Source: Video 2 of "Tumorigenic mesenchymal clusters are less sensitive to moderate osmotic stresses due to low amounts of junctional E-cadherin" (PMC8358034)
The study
The authors add polyethylene glycol (PEG 300) to the medium of cultured non-tumorigenic and tumorigenic cell clusters to raise the osmotic pressure, and examine migration, cell volume, stiffness and the role of cell–cell junctions.

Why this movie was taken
It shows clusters of MDCK cells (a renal epithelial line used as a model of strong cell–cell adhesion) on a glass surface, with 2.5% (v/v) PEG in the medium. In the study's protocol, 8 h of control imaging in plain medium comes before 8 h with PEG. Nuclei (white/grey) are stained live with SiR-DNA and imaged on a Leica SP5 confocal microscope with a ×20 lens. Cell trajectories were recorded with the Matlab plugin Celltracker; the coloured boxes and lines appear to be its tracking overlay. Single panel, total duration 8 h, 96 frames (about 5 min apart if evenly spaced). No clock or scale bar is visible. Identification rests on file order and the supplementary legend.

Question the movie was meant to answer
How do cells in MDCK clusters move, in distance and speed, while exposed to 2.5% PEG?

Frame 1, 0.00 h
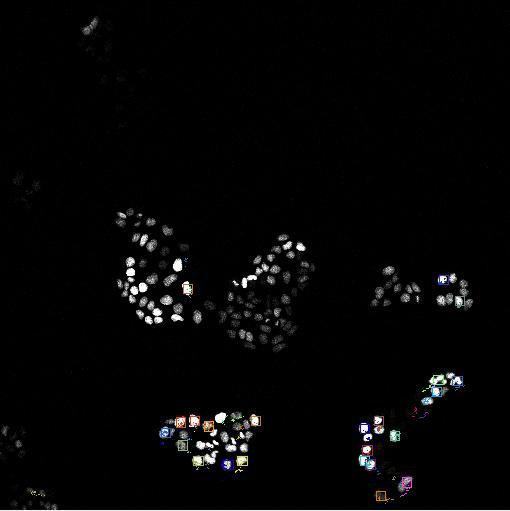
MDCK cells are kidney epithelial cells that hold together in islands through E-cadherin junctions linked to the actin cytoskeleton. In plain medium such islands usually creep and rearrange as a group: edge cells extend lamellipodia and pull on the glass, while junctions pass that force to their neighbours. PEG 300 at 2.5% should add very roughly 90 mOsm by my estimate, drawing water out of the cells within minutes. Shrinkage crowds the cytoplasm and can alter stiffness, cortical tension and junctions, while ion uptake may later restore some volume. The experiment asks whether these cells migrate more or less under that load.

SiR-DNA marks only DNA, so membranes, junctions and cell volume are invisible, and each nucleus stands in for its cell. At the start the cells sit in several separate islands, from about ten to several dozen nuclei, with wide cell-free glass between them. Most nuclei are smooth ovals, consistent with interphase. Some small, very bright ones, notably in the lower central island, and a short upright bar of DNA at the inner edge of the upper right island's left-hand group could be condensed, mitotic or dying, though uneven dye uptake or focal height could also explain them. Tracked cells lie mostly in the lower islands, many at their rims. Their trails are already drawn at this first frame, so they probably show the whole recording's paths rather than movement made so far. Any PEG effect needs the separate control recording.

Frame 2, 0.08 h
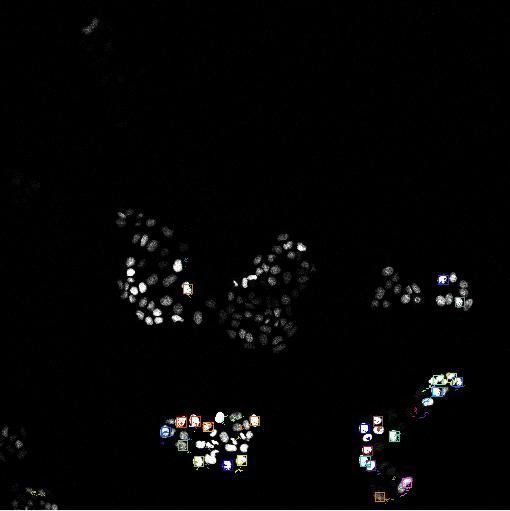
The islands hold their arrangement over these five minutes: nuclei keep the same neighbours, and most shift by no more than a small fraction of a nuclear width. That fits cells still coupled to one another and to the glass. MDCK cells in other studies typically creep at around ten micrometres per hour, so a step of about a micrometre is all one would expect, and this interval cannot show whether PEG slows or speeds them.

Osmotic water loss would act on this timescale, but no consistent nuclear shrinkage is visible, and cell volume itself is unlabelled. SiR-DNA signal falls in many nuclei of the two large central islands while the lower islands stay bright or brighten, which suggests a small focal change rather than a change in DNA. In the upper right island, the short DNA bar now appears as a ring with a dark centre. A metaphase plate tilting within its spindle, or just starting to split, would look like this; a change of focus is the alternative. The other small bright nuclei persist without visible chromosome separation. Trails were already present at the first frame, so they cannot be read as movement since then.

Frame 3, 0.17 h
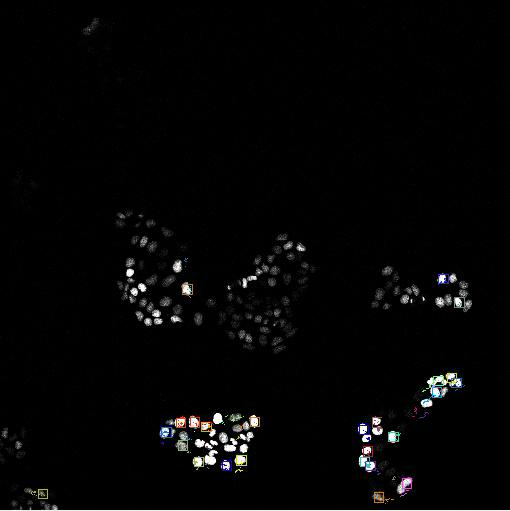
One cell in the upper right island is very probably in anaphase. Its DNA was an upright bar at 0.00 h and a ring at 0.08 h; now two small, bright masses sit a little more than a nuclear width apart, on either side of the bar's position and across its short axis. The spindle pulls compact sister chromatids to opposite poles within minutes, and a plate that tilts and then opens gives this sequence of bar, ring and pair. Apoptotic fragmentation is the alternative, but it would not be expected to respect the plate's axis. This cell can still segregate its chromosomes during the PEG recording.

At the notch of the large central island, a bright DNA sliver now lies farther out from its two bright neighbours and looks smaller. It could be a chromatid set or a dying cell's fragment.

Elsewhere, nuclei keep their neighbours. Most islands shift slightly the same way, which suggests stage drift more than migration, so steps this small say little about cell speed.

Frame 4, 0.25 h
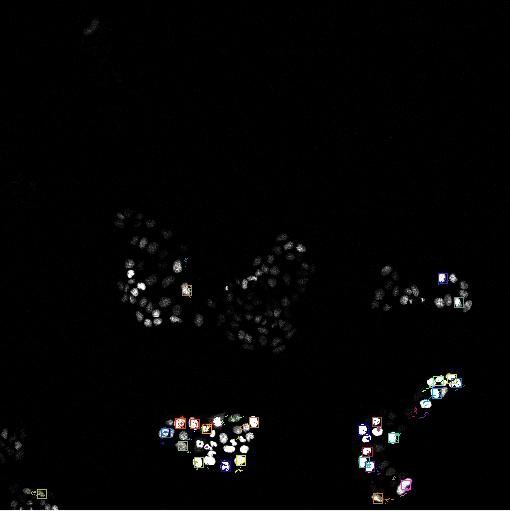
The islands remain coherent, with nuclei keeping their neighbours and no whole-cluster advance standing out from small shared shifts. Fifteen minutes in, cell–cell and cell–glass attachments evidently hold, but the movement is too slight to judge migration under PEG.

In the upper right island, the two presumed chromatid sets both persist and keep their spacing of a little more than a nuclear width. The inner one, beside the neighbouring nuclei, is slightly dimmer than its partner. A matched pair that holds its distance supports anaphase over fragmentation; a slightly tilted spindle would put one set nearer to focus.

At the notch of the large central island, the compact DNA body moves slightly farther out while its two nearest neighbours hold still and fade. It stays small and bright, and neither neighbour is an equally compact partner, so a dying cell's condensed fragment being pushed out is now more likely than a chromatid set.

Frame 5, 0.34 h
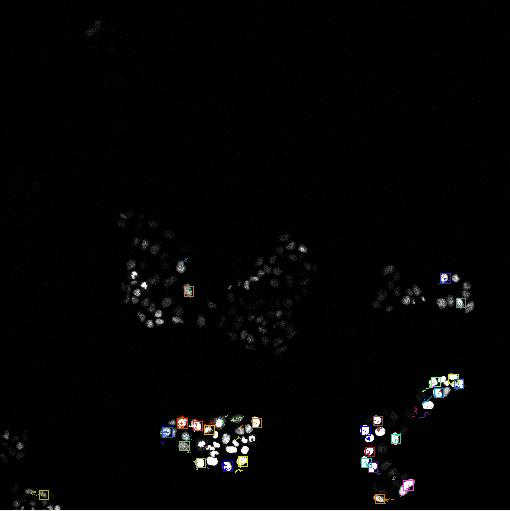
The MDCK islands still hold together at about 20 minutes, with no measurable migration of their own. Nuclei in every island, including ones separated by bare glass, move the same way by a similar small amount while keeping their neighbours. Cells in unconnected islands have no obvious way to coordinate such a step, so this is almost certainly stage drift; until it is subtracted, it would add false distance and speed to the tracks. The active forces are probably still balanced across junctions and glass contacts, with any real creeping too small to resolve over five minutes.

In the upper right island, the two presumed sister chromatid sets remain as a pair, still about a nuclear width or slightly more apart, the inner one dimmer. That fits late anaphase or telophase. At the notch of the large central island, the compact DNA body dims and stops moving outward relative to its neighbours, so my suggestion that it was being expelled is weaker; it may simply be leaving focus.

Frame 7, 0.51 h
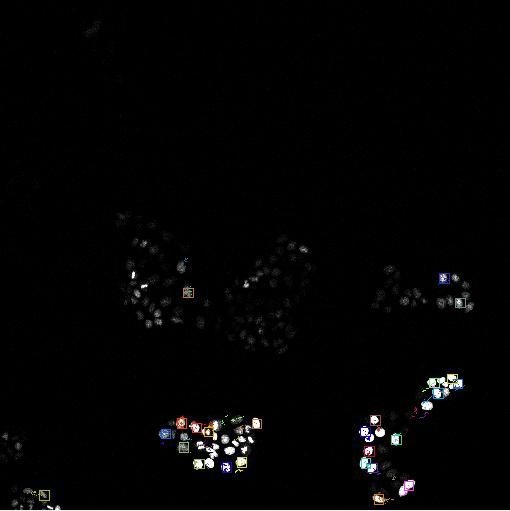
Two cells in the left central island are probably lining up their chromosomes for division. Over ten minutes, two compact, bright DNA masses on its outer side become short bars at different angles, one narrowing before the other. That is what metaphase plates look like edge-on: spindle microtubules gather condensed chromosomes at the cell's equator. A pyknotic nucleus could also look compact, so separation of each bar into matched halves is the test. On the left of the lower central island's interior, another short bar thickens and begins to look double by 0.51 h, as a plate at the start of anaphase would. Some cells can evidently still build spindles half an hour into the recording.

Motion now looks less uniform than pure stage drift. In the lower central island, several nuclei on the left and lower side shift outward while the right rim barely moves, and one rim nucleus in the lower right island shifts outward by about a third of its width. Local edge creeping is possible, though these steps are small.

In the upper right island, the separated pair keeps its spacing while the inner mass broadens and dims, as decondensing daughter chromatin would. The DNA body at the notch has faded as many neighbours dim, so its fate is unresolved.

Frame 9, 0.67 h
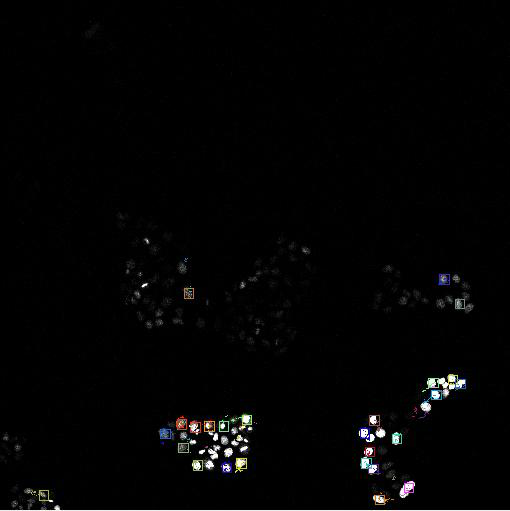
Cells in two islands separate their sister chromatids within these ten minutes. In the left central island, the outer DNA bar stays bright to 0.59 h, then gives way to two small, dim masses on either side of its position, across the bar's short axis, as spindle forces in anaphase would leave them. In the lower central island, the interior bar on the left becomes two bright masses about one and a half nuclear widths apart, again across its short axis, by 0.59 h. A cell on that island's upper rim does the same along the rim: its large bright mass looks double at 0.59 h, and the halves are more than a nuclear width apart by 0.67 h. A tracking box is now centred on each half, one of them having jumped from another nucleus, so part of that recorded distance is chromosome separation and a switch between cells.

In the left central island, the other bar stays whole, so that cell may still be attaching chromosomes or held at the spindle checkpoint, or it may be pyknotic. Higher up, a compact nucleus has narrowed into a short bar, a third plate candidate. General dimming again suggests focus. At the lower central island's right corner, a bright nucleus ends about a nuclear width farther in, perhaps drawn inward as the cell rounds; no island advances.

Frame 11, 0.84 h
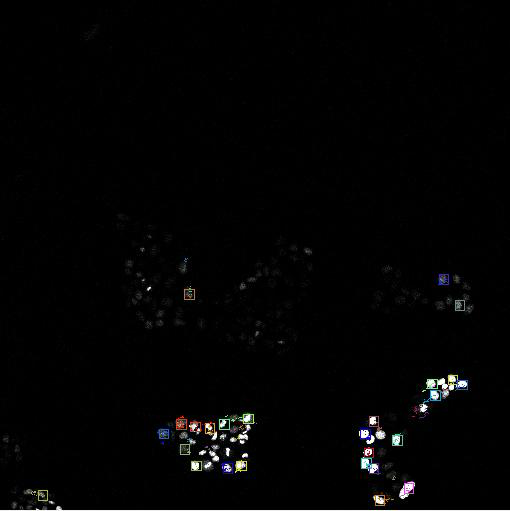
Two more cells in the left central island are pulling their sister chromatids apart, and this time the case for anaphase is strong. The bar I thought might be stalled or pyknotic opens at 0.76 h into a small ring with a dark centre, as two closely spaced chromatid sets would look. By 0.84 h a bright mass and a fainter partner lie farther apart across the old bar's short axis. The higher plate candidate first broadens and dims, then becomes two small masses more than a nuclear width apart, again across its short axis. Kinetochore microtubules shortening and the spindle lengthening would do this within ten minutes, so segregation still works in PEG. Cytokinesis cannot be seen with a DNA dye.

In the lower central island, one interior nucleus narrows to a short bar, possibly another plate, though its neighbours also look smaller, so focus may contribute. Islands stay intact; rim nuclei move only slightly and in differing directions, with no clear collective advance.

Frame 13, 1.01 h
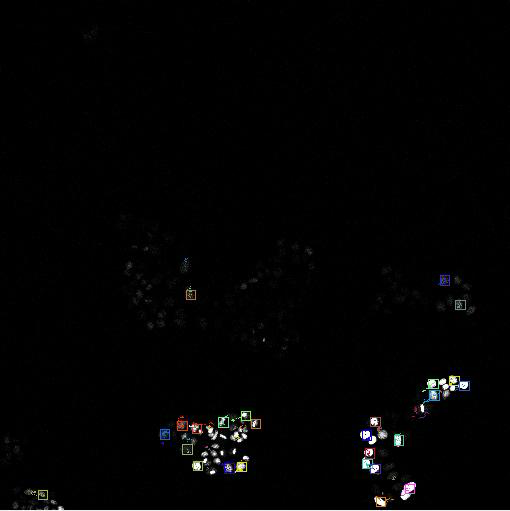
Three cells in the lower central island separate their chromosomes almost together between 0.93 and 1.01 h, which is why its pattern of DNA changes so abruptly. The interior bar, unchanged until then, gives way to two masses on either side of its position, about one and a half nuclear widths apart across its short axis. Below it, a bar seen at 0.84 h turns to a rounder plate at 0.93 h and then becomes another such pair. At the upper right rim, a large bright mass splits into two, and a tracking box appears on the outer half. Three matched pairs are far better explained by anaphase than by crawling, which could not cover such distances in five minutes, or by a focal change. The spindles of these cells therefore work in PEG, but their steps must not be counted as migration.

In the left central island, the compact DNA masses lose their brightness by 0.93 h. Decondensation in telophase would do this, though nearby nuclei dim too. In the right central island, a tilted bar lasts through 0.93 h and is then replaced by two smaller bodies across its short axis, probably another anaphase, though the signal there is weak. A second, flat bar lies nearby.

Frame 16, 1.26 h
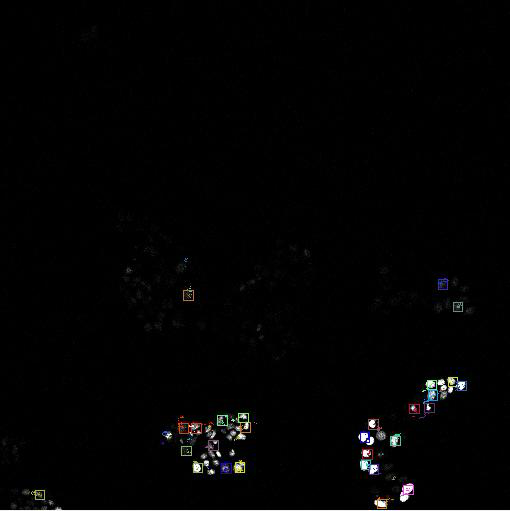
A cell in the narrow strand between the two arms of the lower right island has very probably divided. Its large round nucleus condensed into a single bright, elongated bar by 0.93 to 1.01 h; by 1.09 h two compact masses already lie close together on either side of the bar's position, and by 1.18 h they are more than a nuclear width apart. They hold that spacing at 1.26 h, and each has gained a tracking box. Anaphase spindle forces would separate sister chromatids this quickly. In the right central island, the flat bar gives way at 1.09 h to two small bright masses across its short axis, probably another anaphase. Divisions are still under way more than an hour into the recording.

At the upper right rim of the lower central island, the two daughter masses that parted at 1.01 h now draw together, the outer one moving inward by about half a nuclear width. Daughter cells respreading after division, or pulled by junctional tension, would do this; the track that follows the outer one therefore records division as well as migration. The other separated pairs in that island largely persist as they dim, so they were not a one-frame flicker. No island spreads.

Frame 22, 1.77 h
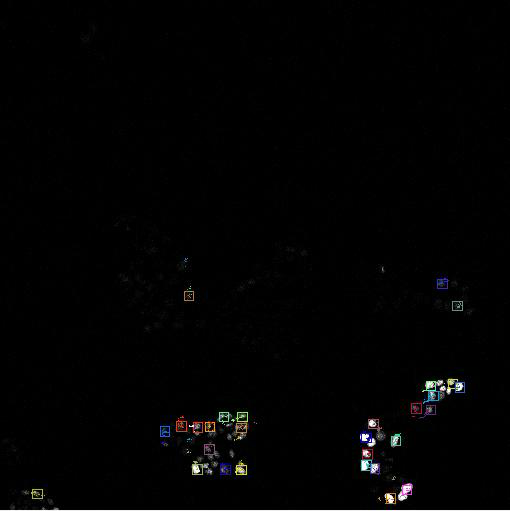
A cell at the left rim of the lower central island has divided its chromosomes. From 1.35 to 1.43 h its DNA is a very bright bar; at 1.52 h two bright masses lie more than a nuclear width apart across the bar's short axis, and both dim and broaden to 1.77 h, as anaphase followed by decondensation would look. A tracking box lands on one half, so that track starts with a daughter.

A cell at the lower tip of the lower right island is migrating for itself. Its nucleus creeps steadily toward the nearest pair for half an hour, covering most of a nuclear width while those neighbours barely move, which rules out stage drift. Probably it crawls on a lamellipodium or is drawn in by a contracting junction; either way, PEG has not immobilised it.

In the upper right island, a faint nucleus brightens from 1.60 h and narrows to a bar by 1.68 to 1.77 h, probably a new metaphase plate. The presumed daughters in the strand remain as two nuclei, supporting division. Broad dimming probably reflects focus or dye fading, not DNA loss.

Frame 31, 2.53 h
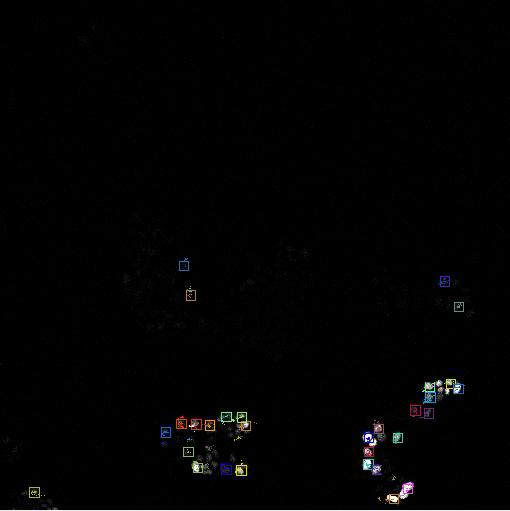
A second MDCK cell is now moving for itself. The cell at the top of the left arm of the lower right island moves inward toward the nearest cells by over half a nuclear width relative to them, mostly between 1.85 and 2.19 h, then slows as it reaches them. The tip cell creeps a little farther and now nearly abuts its pair. The two ends of the island also shift slightly toward each other, while other islands move differently, so stage drift cannot explain it. Tension in the actin cortex, passed through E-cadherin junctions, could draw these cells together; crawling is also possible, since neither structure is labelled. No spreading onto free glass is visible here.

In the upper right island, the metaphase bar lasts to 1.85 h; at 1.94 h two small bright masses flank its position a little more than a nuclear width apart, across its short axis, and they are fainter but still paired at 2.02 h. That is anaphase followed by dimming as the chromatin decondenses.

The lower central island keeps its outline. Tracking of its dim interior nuclei breaks and resumes, making their distances unreliable.

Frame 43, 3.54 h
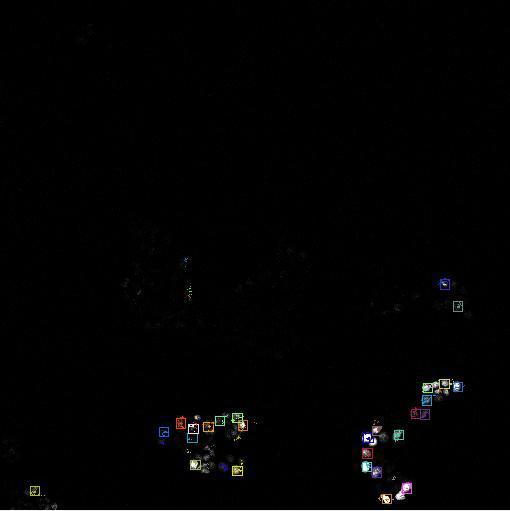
An upper-rim cell of the lower central island has probably divided. Its DNA stays in one place to 3.28 h; by 3.37 h a very bright mass lies toward the free glass and a dimmer one inside the rim, more than a nuclear width apart on opposite sides of the old position. Both remain at 3.54 h, the outer one still the brighter but fading, as anaphase and then decondensation would leave them. The unequal brightness may mean the spindle was tilted out of the focal plane. The old track ends and a new one starts on the inner mass, so spindle-driven displacement could be counted as migration.

The tip cell of the lower right island has reversed: it creeps outward, mostly in the first half hour, by over half a nuclear width, and the nearer cell of its pair follows partway. Probably it crawls on the glass while a junction pulls its neighbour along, so my cortical-tension idea does not explain all this island's motion. In the strand above, the two daughters of the earlier division slowly close up by a few tenths of a nuclear width. Movement therefore persists under PEG, but locally and without a common direction.

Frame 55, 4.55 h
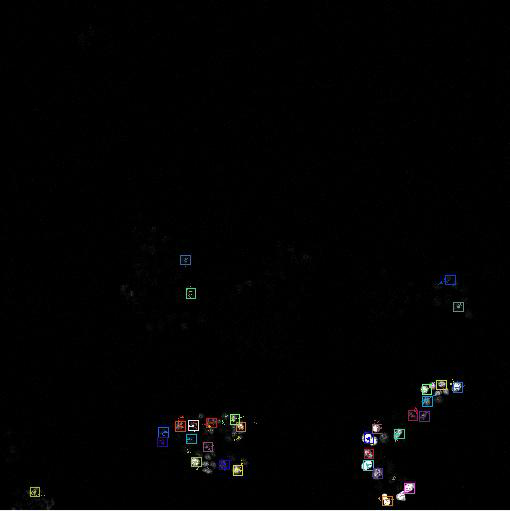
The MDCK cells keep making short, reversible moves while their islands hold position. In the upper end of the lower right island, one nucleus first edges toward the outermost cell, then turns at about 3.87 h and creeps back by roughly half a nuclear width while both flanking cells barely move. Probably the cell is crawling within its junctions, or is pulled by shifting cortical tension; neither can be seen.

Lower in that island, the tip cell's outward creep stalls and the farther cell of its pair edges outward instead. The two dim arm cells now separate slightly, so their earlier closing up was not a lasting contraction.

In the lower central island, the outer presumed daughter fades while the inner one stays put after a small early shift, so cytokinesis remains unproven and decondensation or focus could explain the loss. In the upper right island, a tracked bright nucleus dims and its lost box returns more than half a nuclear width away, more likely a track switch than a sprint.

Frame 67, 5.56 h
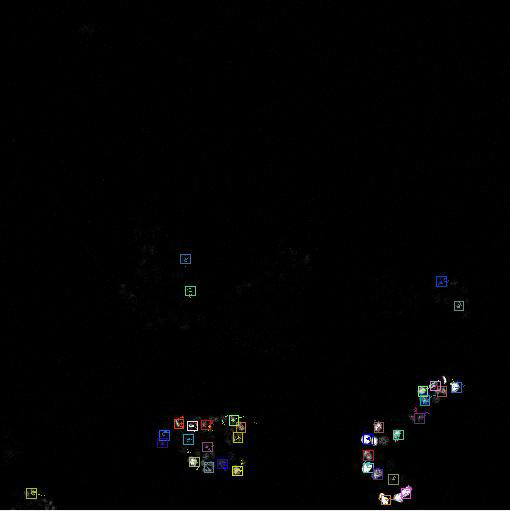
An upper-end cell of the lower right island is probably in mitosis. It is the nucleus that crept back earlier: its broad form is lost around 4.88 h, a bright patch persists on the free-glass side, and by 5.31 to 5.56 h this has sharpened into a thin, curved bar. Chromosomes condensing and lining up on a spindle would look like this edge-on, but the curve also fits chromatin collapsing in a dying cell; splitting into matched halves would decide.

Below, the tip cell hardly moves. The box on the farther cell of its pair slides inward, toward the tip, by about half a nuclear width, but that cell's outer end stays where it was while the two nuclei come to abut. The step is therefore largely the tracker settling between two touching nuclei, with little real movement. One arm cell slides smoothly toward the left arm by about half a nuclear width, though its neighbour's track has ended. Crawling or junctional pulling could drive it.

In the upper right island, the jumped box reappears back near its earlier place, supporting a track switch. The lower central island largely holds, so PEG-exposed cells still move locally, without collective advance.

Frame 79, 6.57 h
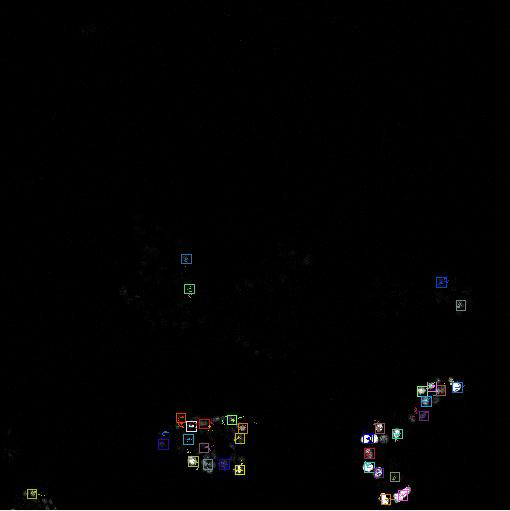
The upper-end cell of the lower right island has very probably segregated its chromosomes, so my dying-cell alternative now looks much weaker. The thin curved bar, still whole at 5.64 h, gives way by 5.73 h to two bright masses on either side of its short axis, about one and a half nuclear widths apart. They keep that spacing and dim through 6.57 h, as anaphase followed by decondensation would look. Spindle machinery therefore still works nearly six hours into the recording; cytokinesis remains unseen.

A second cell, at the upper-left rim of the lower central island, divides soon after. Its DNA is a bright mass to 5.89 h; by 6.06 h a bright set lies toward the free glass and a fainter partner more than a nuclear width away inside the rim. The outer set fades by 6.23 h while the partner stays faintly visible. The track follows the outer set and then rests where no clear nucleus remains, so its outward step is spindle-driven, not migration.

In the lower right island, the box on the tip pair slips a little farther in toward the tip cell, and one arm cell slides slowly toward the upper end. Junctions probably hold these islands together while cells make small local adjustments; no cluster advances.

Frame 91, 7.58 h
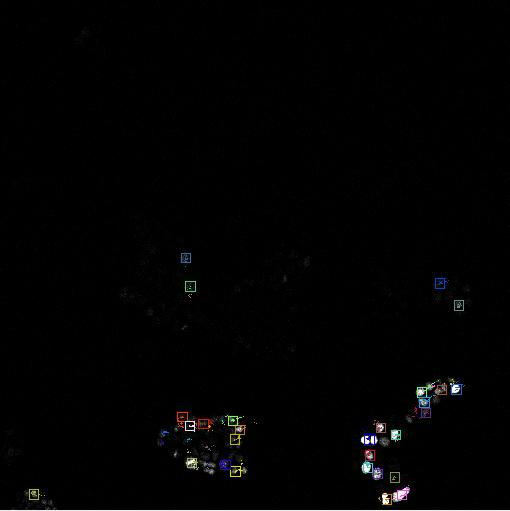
The cell at the lower right corner of the lower central island has probably divided. Its DNA stays in one place through 7.07 h. By 7.16 h two bright masses flank that position, more than a nuclear width apart, and both are still present, dimmer, at 7.58 h. Anaphase fits best, so cells can probably still segregate chromosomes after seven hours in PEG. The track follows the inner mass, counting a spindle-driven step as migration. On the same island's left side, a faint nucleus sharpens from 7.07 h into a narrow bright bar that is still whole at 7.58 h, probably another metaphase plate.

Two neighbouring tracked cells above the dividing corner then move inward together by about a third to half a nuclear width, mostly after 7.24 h. Mitotic rounding and division may have redistributed junctional tension, but ordinary crawling would look the same.

In the lower right island, two arm cells gradually close up by a few tenths of a nuclear width while the tip group nearly stands still. Several interior tracks in the central island drop out although nuclei remain visible, so distances there are incomplete. No island advances.

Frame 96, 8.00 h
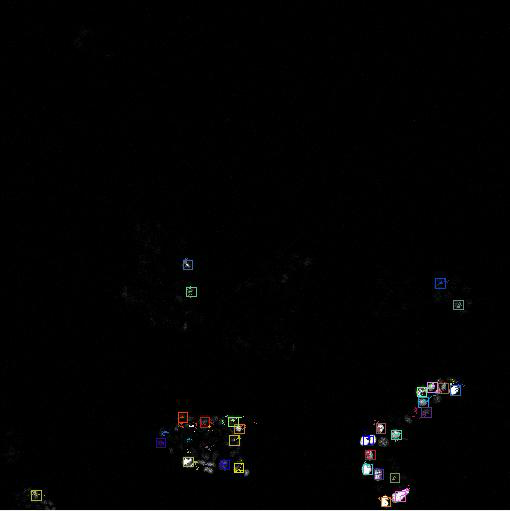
Two neighbouring MDCK cells in the left central island travel together deeper into the island to the end of the recording. The upper nucleus covers most of a nuclear width in 35 minutes and the lower somewhat less, while both tracked cells in the upper right island stay put, so stage drift cannot explain it. Their junctions probably couple them, with crawling or tension from nearby cells as the drive. The upper nucleus also becomes brighter by 7.92 to 8.00 h, perhaps condensing for mitosis, though focus could contribute.

On the left side of the lower central island, the narrow DNA bar lasts to 7.75 h, and at 7.83 h two small masses lie about a nuclear width apart across its short axis before fading. This is probably another anaphase, close to the eighth hour. At the lower right corner, both presumed daughters persist, and the inner one creeps toward its sister by nearly half a nuclear width, which fits repositioning after division.

Tracks again start and stop beside visible nuclei. Over eight hours in PEG, cells moved locally and divided, but no island advanced; whether PEG changed their speed needs the control recording.

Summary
MDCK cells live as islands in which, as other work shows, E-cadherin junctions and actin share pulling forces. PEG should draw water from them, but SiR-DNA reports only nuclei, so volume, junctions and protrusions stayed unseen. For eight hours the islands kept their general positions without spreading onto free glass. Motion in the first hour was dominated by a shared drift of about half a nuclear width. Individual cells later moved beyond it, often reversibly: a tip cell of the lower right island moved inward by 1.77 h, reversed by 3.54 h, then nearly stalled. Several upper-end cells of that island shifted together toward its other arm over the whole recording. Cells also kept dividing. Matched DNA pairs appeared in many cells in the first two hours (0.17, 0.59–0.67, 0.76–0.84, three cells together at 1.01, then 1.09, 1.52 and 1.94 h) and in fewer later (3.37, 5.73, 6.06, 7.16 and probably 7.83 h). The sudden pattern change in the lower central island at 1.01 h was this burst of anaphases. The central islands dimmed greatly by 1.26 h, so later divisions there could be missed.

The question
Cells move slowly and locally in PEG. After the first hour a tracked cell typically shifts about 0.3 nuclear widths in an hour and 0.5 in three hours; the largest net shift, at the upper end of the lower right island, is about two widths in eight hours. In the paper's recording without PEG, the typical shift is about 0.9 widths in an hour and 1.8 in three, and cells spread out onto free glass. So PEG-exposed MDCK cells here move roughly a third as far, and the gap widens with time because their moves reverse. If a nucleus is about 12 µm wide, that is roughly 4 µm in an hour against 10 µm. This compares one field of each, with different islands, and only tracks that could be read. Box jumps and chromosome separation add false distance in both recordings, and plain-medium imaging comes first in the protocol, so time and light exposure also differ. The cause of the slowing (stiffness, junctions, adhesion or volume) is not shown.

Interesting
First, chromosomes still segregate under PEG, even after seven hours, but divisions become rarer. In the two lower islands I count about seven separations in the first two hours and five in the next six. Cells already committed may finish mitosis while fewer enter it. PEG could do this, but so could the dye: SiR-DNA cut mitotic entry in RPE1 and U2OS cells without changing mitotic duration [PMC5962532], and with imaging light it impaired segregation in human lines [PMC10509460]. Fading may also hide late divisions. H2B reporters without SiR-DNA, with and without PEG, would separate these.

Second, upper-end cells of the lower right island shift toward the other arm as neighbours (0.00, 4.55, 8.00 h), well beyond the drift. Junctional tension could be compacting the island, or the cells could be crawling together. I am fairly sure of the shift and unsure of its cause. Traction microscopy and E-cadherin or myosin II inhibition would distinguish these.

Third, central islands lose nearly all signal by 1.26 h while lower ones first brighten, then fade more slowly. Focus or field tilt is most likely; bleaching, dye washout or efflux could contribute. Early dimming also appears in the recording without PEG, so it need not be a PEG effect. Z-stacks with H2B-GFP, and an efflux inhibitor, would separate these.

